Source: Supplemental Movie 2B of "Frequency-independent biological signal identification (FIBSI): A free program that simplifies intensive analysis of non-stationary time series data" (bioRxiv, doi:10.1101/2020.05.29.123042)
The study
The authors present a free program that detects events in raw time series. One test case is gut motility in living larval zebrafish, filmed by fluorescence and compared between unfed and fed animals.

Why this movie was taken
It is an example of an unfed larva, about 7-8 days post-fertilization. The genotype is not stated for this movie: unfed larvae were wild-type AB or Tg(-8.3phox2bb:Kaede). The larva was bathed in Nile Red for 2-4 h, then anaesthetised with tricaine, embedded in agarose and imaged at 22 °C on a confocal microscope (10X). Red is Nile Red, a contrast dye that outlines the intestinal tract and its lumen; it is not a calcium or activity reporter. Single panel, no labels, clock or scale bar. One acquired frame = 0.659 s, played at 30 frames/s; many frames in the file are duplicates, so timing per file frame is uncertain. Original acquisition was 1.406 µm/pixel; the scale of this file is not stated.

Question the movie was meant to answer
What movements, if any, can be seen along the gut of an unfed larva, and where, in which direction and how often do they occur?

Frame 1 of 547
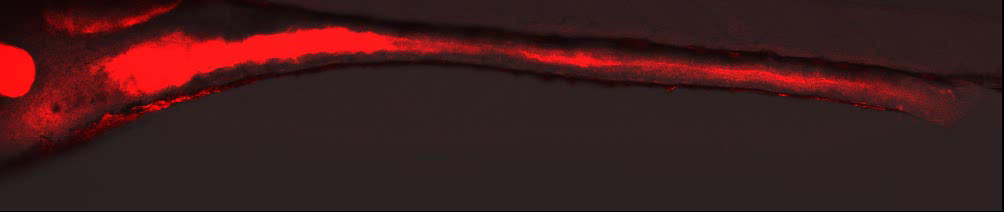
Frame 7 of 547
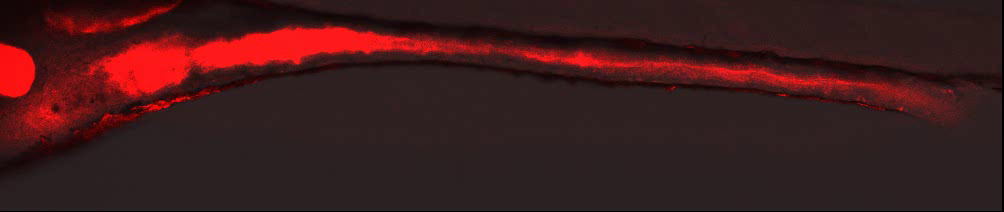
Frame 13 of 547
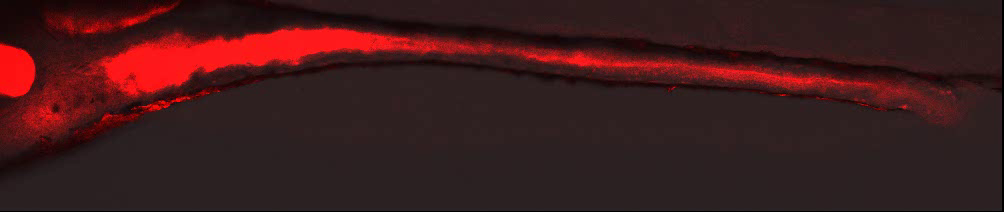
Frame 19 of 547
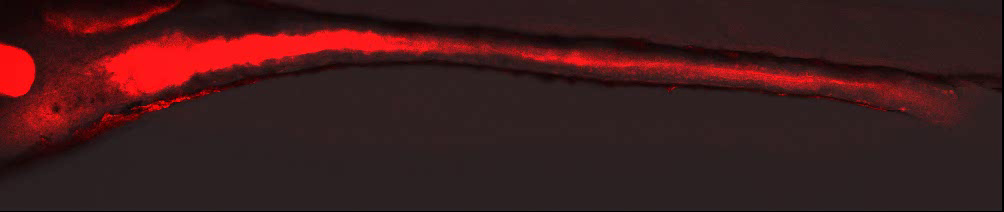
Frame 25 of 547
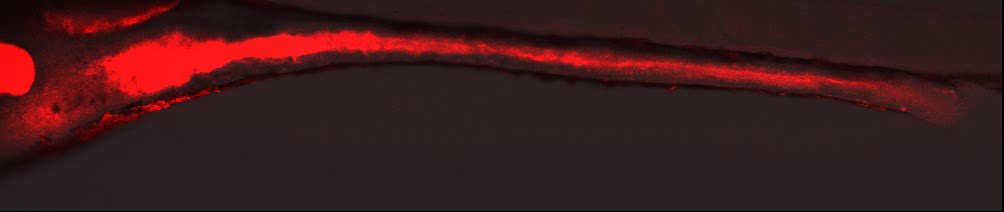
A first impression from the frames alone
Three concurrent rhythms whose periods are not simple multiples. The notes measure bulb waves about 24.4 frames apart, ventward waves about 81 frames apart and terminal dips about every 10 frames. The ratios, about 3.3 and 2.4, are not whole numbers. Bulb and mid-intestinal waves nevertheless start near the same outlet region. A simple every-third-beat block from one pacemaker would give a whole-number ratio. The pattern therefore hints at separate oscillators, or at one source with variable block (sometimes three, sometimes four bulb waves per ventward wave). With only seven ventward waves these cannot be separated.

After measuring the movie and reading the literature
Three gut rhythms run without tight locking
In one unfed zebrafish larva, mouthward waves in the front gut come about every 16 seconds, tailward waves about every 54 seconds and twitches at the gut's end about every 7 seconds; the seven tailward waves show no tight timing to the front-gut beat, but seven are too few to tell separate pacemakers from one pacemaker with irregular block.

What cannot be settled comes first: the movie shows dye in the lumen, not pacemaker activity, and holds seven ventward waves. Whether there are two generators or one source with irregular block is untested.

The rhythms themselves are clear. In the bulb, constrictions run towards the mouth every 24.1 frames; unseeded picking finds 20 of 22 expected waves. Beyond the outlet, seven constrictions run towards the vent at intervals of 75-89 frames, mean 82. Near the vent a small ripple recurs about every ten frames, less regularly (CV 0.24), with two spectral peaks and no separate peak in the first quarter. No frame is duplicated, so these are 15.9, 54 and about 6.8 s.

The periods are not in strict whole-number ratio: the mean is 3.40, and at x=400 all six intervals lie between 3.1 and 3.7 bulb periods. A mixture of 3 and 4 would give the same mean, so phase is the better test. The seven ventward onsets show no significant clustering in the bulb cycle under any onset marking (R 0.13-0.46), against R 0.99 for 21 bulb waves at another position. Locking with 2 s of jitter would seldom look so scattered; locking with 3-4 s could.

Several measurements go the other way. Five of seven ventward waves appear to leave from an apex shared with a bulb wave (by eye). Spacing comes closest to whole numbers at that apex (p 0.06), R falls with distance from it, and a loose lock fits slightly better than uniform phase, with extra parameters. Movie 2A has whole-number related spectral peaks, probably harmonics. Movies 2C-2E show both rhythms without phase preference (12 waves; 19 with this movie, p 0.92), but their onsets were seeded by eye and their early parts selected. In 2E the four intervals are 3.6-5.7 bulb periods.

I therefore favour two adjacent, weakly coupled generators at only 0.5, variable block at 0.3 and content-triggered waves at 0.15.

The source paper already reports opposing waves at regional rates from a pacemaker-like zone and faster cloacal movement; Fig 4D appears to plot this movie. Figs 3, 4 and S3 contain no phase or ratio analysis. The nearest paper opened, PMC11611181, reports regional waves and separate rectal waves; PMC8821699 separates strong from regular weak cycles. Only the simultaneous phase test is added, and it is underpowered.

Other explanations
(1) One source with variable 3:1 or 4:1 block and 5-6 frames (3-4 s) of jitter: 0.3. For: the against-list above; x=300 ratios 3.77, 3.42, 3.16, 3.97, 3.16, 3.01 total about 20.5 cycles. Against: needs more jitter than the bulb waves show (about 1-2 frames); no clustering in three other movies (12 waves, weak test); block of 5-6 needed in 2E.
(2) Ventward waves triggered by filling or by neural reflex rather than an oscillator: 0.15. For: onset varies and waves carry content; a calcium study separates reflex-like events from a regular weak cycle. Against: intervals are fairly regular here (CV about 7%). Untested.
(3) Artefact (duplicates, drift, bleaching, display): under 0.02; checks. Saturation in the bulb centre affects amplitude more than timing.
(4) Strict every-third-beat lock: disfavoured for this movie; 72.4 frames predicted, 6 of 6 intervals longer (75-89).

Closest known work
Nearest: PMC11611181 (opened): kymographs of 7-dpf larvae; bulb mainly retrograde, mid-intestine anterograde, rectal end with its own waves, intervals by region. Same: regional rhythms and directions. Differs: three regions described separately; the passages read give no relative phase. 
PMC8821699 (opened): strong descending/ascending calcium waves (mean interval 175 s at a bolus) and a distinct regular weak caudal cycle, 1.1-1.7 per min, against 1.1 per min here; no bulb-to-midgut phase in the passages read. 
PMC6357389 (opened): regional peristaltic rates, bulb outlet as the transition of wave direction. 
PMC11602112 (opened): serotonin and other drugs change bulb but not posterior rate. 
PMC4740389 (listing only, not opened): weakly coupled oscillator model of the interstitial-cell network. 
Left as new: only the phase test between bulb and ventward waves recorded together, underpowered. The older zebrafish maps cited by the source as refs 31-32 were not found by search, so they may contain it.

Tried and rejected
Duplicate or spliced frames: none. Strict 3:1 lock: disfavoured. Reset of the bulb clock by ventward waves: 2 of 7 follow short bulb intervals (22.4 and 20.9 frames, ending at 265 and 507), the other 5 show no clear jump and the origin shifts in those cycles, so not claimed. Terminal-to-bulb locking at harmonics 1, 2, 3, 5: none. Dip-picking at x395-415 and x890-915 gave unstable intervals and was replaced by front fitting and local band-limited analysis.

